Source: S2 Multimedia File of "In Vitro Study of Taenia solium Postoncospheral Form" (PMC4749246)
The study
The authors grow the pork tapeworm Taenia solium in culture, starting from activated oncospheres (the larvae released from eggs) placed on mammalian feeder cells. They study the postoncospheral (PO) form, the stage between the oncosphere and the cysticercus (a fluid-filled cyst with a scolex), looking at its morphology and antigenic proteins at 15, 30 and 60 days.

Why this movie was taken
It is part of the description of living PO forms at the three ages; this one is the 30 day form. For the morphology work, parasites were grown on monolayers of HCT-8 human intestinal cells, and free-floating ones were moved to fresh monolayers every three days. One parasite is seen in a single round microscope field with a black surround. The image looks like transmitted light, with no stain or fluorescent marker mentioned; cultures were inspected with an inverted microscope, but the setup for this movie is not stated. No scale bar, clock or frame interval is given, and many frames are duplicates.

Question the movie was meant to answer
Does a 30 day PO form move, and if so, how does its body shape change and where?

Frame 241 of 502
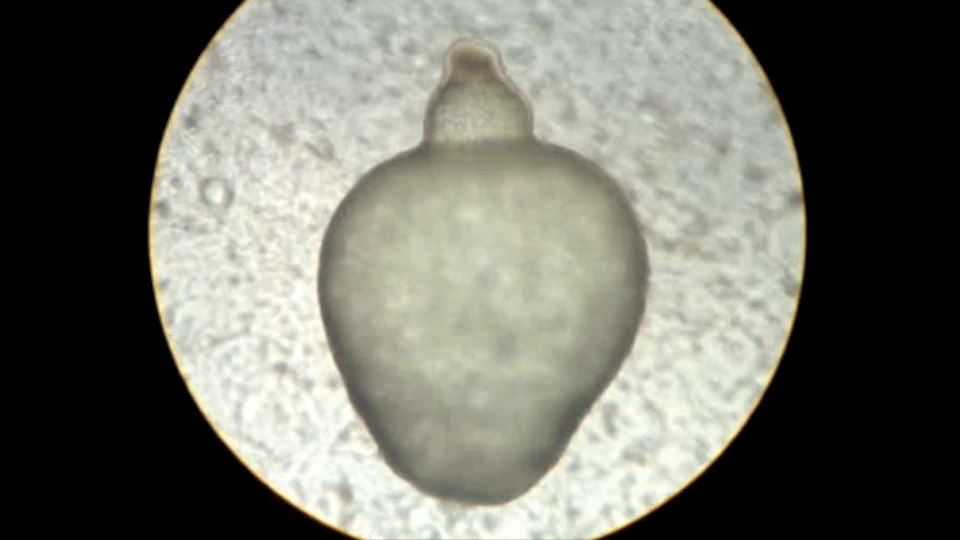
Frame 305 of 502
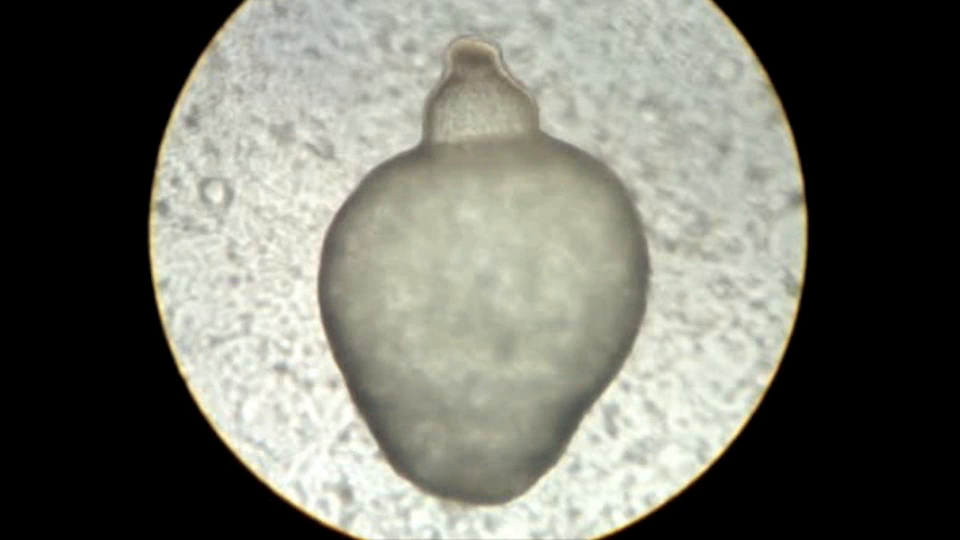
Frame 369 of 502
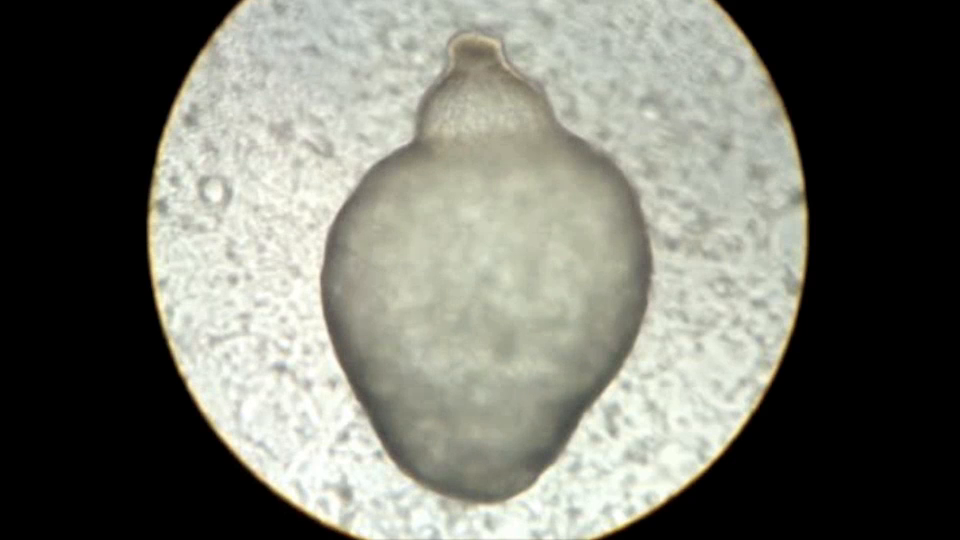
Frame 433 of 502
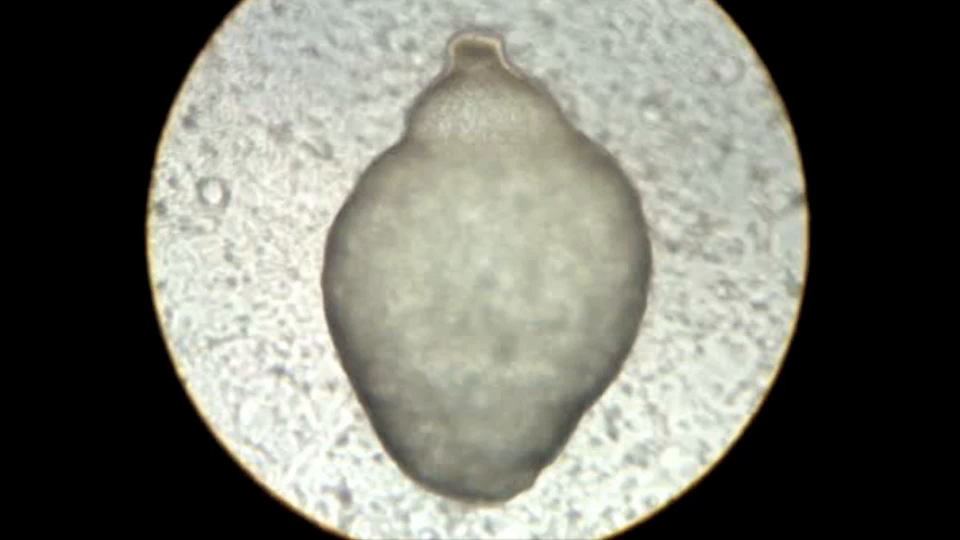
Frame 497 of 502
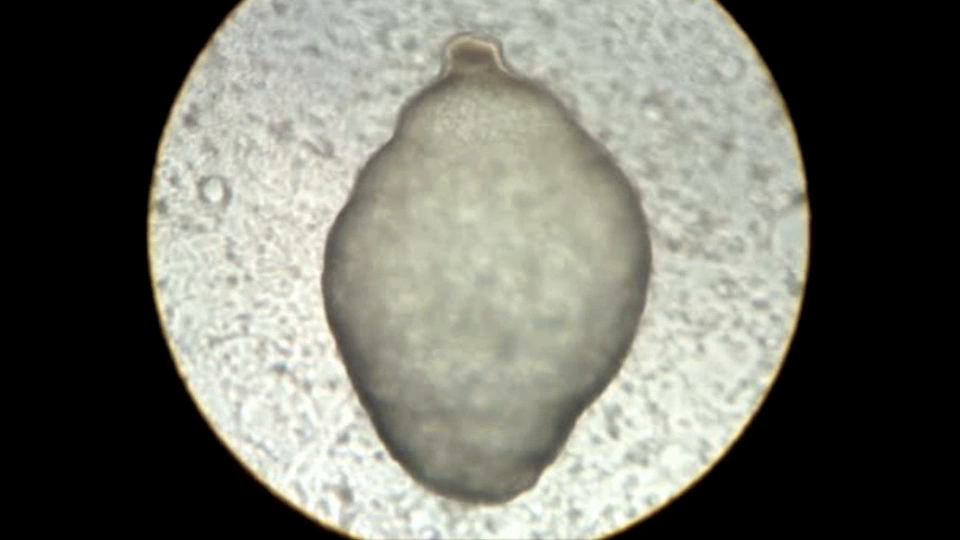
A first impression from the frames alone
A finely grained wall patch appears in the sleeve and keeps its own lower edge after the crease opens. Seen: as the sleeve fills, a fine dotted texture becomes clear in its wall, with dots roughly in rows around frames 369-386. It ends near the sleeve-bladder junction, and no matching grain is seen over the bladder, where the mottling moves with the monolayer. By frames 433-501 the patch occupies mainly the middle of the cone, while the flank crease lies farther out, so the outline and the textured patch no longer spread together. Inference: the patch could be a distinct wall territory (denser muscle grid, subtegumental cells, surface folds or a growth zone), with smoother bladder wall recruited around it. The main alternative is optical: the sleeve is thinner and nearer focus, so similar grain elsewhere may be hidden.

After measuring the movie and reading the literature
Grainy neck of a young tapeworm cyst
In one filmed tapeworm larva, fine dots belonging to its own wall show up in the bulge at one end as it fills, but late in the film the lower border of the dotted area slips slightly over the tissue, so it may be a limit of the image and not the edge of a special patch of wall.

The deciding tests, focusing through a living form and staining its nuclei, could not be run here, and only one 30 day animal was filmed. The cause remains untested.

A 30 day Taenia solium larva is a fluid-filled bladder that pushes out a neck-like sleeve at one pole. The first reader saw fine dots in that sleeve, ending at a lower border that remained after the crease between sleeve and bladder opened, and suggested a distinct piece of wall.

The dots are real. Fine contrast in the sleeve is about two to three times that over the bladder. They belong to the animal: 9 of 9 tracked dots rise with the filling sleeve, while 3 of 3 patches of the cell layer barely move. The flanks do spread past the dotted area.

The border is less convincing. From frame 371 to 486 it creeps down 2-5 px in 9 of 9 definitions, while the wall just above moves up 5-6 px. Matching image sharpness did not remove this, and a border fixed to tissue would have read 5 px upward. So, late in the film, the visible limit slips by about 7-11 px on a patch some 50 px tall.

Several results go against a strong reading. From frame 311 to 371 border and dots rise together. Grain arriving from under the border is found in only 8 of 15 usable tracks back to frame 371 and 2 of 5 to frame 311. The video's compression grid is strong, and the late border sits on one of its lines. That makes the border suspect as anatomy, but also blurs the slip measurement.

The simplest account is ordinary wall texture, recorded only in the thin, face-on sleeve, with the deep bladder, its shoulder and compression hiding it elsewhere. The paper's stills fit: Fig 1c shows a 30 day form speckled over much of its body and a grainy protuberance above a blurred bladder. The 15 day movie is grainy all over; neither of 2 other movies shows a confined patch, though age and magnification differ.

A real polar difference is not excluded. In Fig 2c one 30 day form has a pole crowded with nuclei and coarser in transmitted light, and the text calls microtriches there more developed. PMC6435196 describes cells gathered in the protuberance at 60 days. So a denser pole is already visible in print. What this movie adds is small: the dots travel with the wall, and their late border cannot be trusted as a tissue edge.

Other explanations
1. Distinct wall territory whose border is the edge, about 12%. FOR: dense DAPI pole and coarser texture in 1 of 1 day-30 specimen shown in Fig 2c; ridged protuberance in Fig 4a II; edge and dots move together from 311 to 371. AGAINST: late slip in 9 of 9 definitions; nuclei and microtriches cover the whole body. A gradual density difference without a border that adds to the contrast: about 25%, can coexist with the best explanation.
2. Monolayer seen through the sleeve, under 2%: dots move with the animal.
3. Compression: creates the dots, under 3% (coherent over many frames). Sharpens or pins the late edge: likely, part of the best explanation.
4. Folds of a contracted wall, about 10%: dots persist as the sleeve widens, but folding was not tested directly.

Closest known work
Nearest: PMC4749246 (source, opened): same stage and protuberance; stills show its grain and the denser pole. Left over: only that the dots travel with the wall and that the late border does not follow them.
PMC6435196 (opened passages): T. solium and T. saginata forms, protuberance at 30 days, cells accumulated in it at 60 days; no live wall texture in the passages read.
PMC8016263 (opened passages): proliferating cells concentrated in buds of T. crassiceps and present in racemose T. solium bladder wall; a lead for a dense pole, different form.
PMC11172544 (opened passages): EdU-labelled cells mainly in nascent buds and scolex of T. crassiceps; different species and stage.
Other hits seen only as search openings.

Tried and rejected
Monolayer seen through the sleeve: rejected. Duplicate frames or noise: rejected. Sharpening as cause of the slip: tested, did not remove it. Column-strip edge estimate was noisy and gave gaps up to 28 px; replaced by nine pooled definitions. These are variants of one measurement on one movie, not nine independent tests. My earlier feed-in claim (six of seven patches, a check, no round-trip check) is withdrawn: with the check it is 8 of 15 at frame 371 and 2 of 5 at frame 311. Tracks at the top of the patch had up to 4.5 px round-trip error and were not relied on. One script failed.

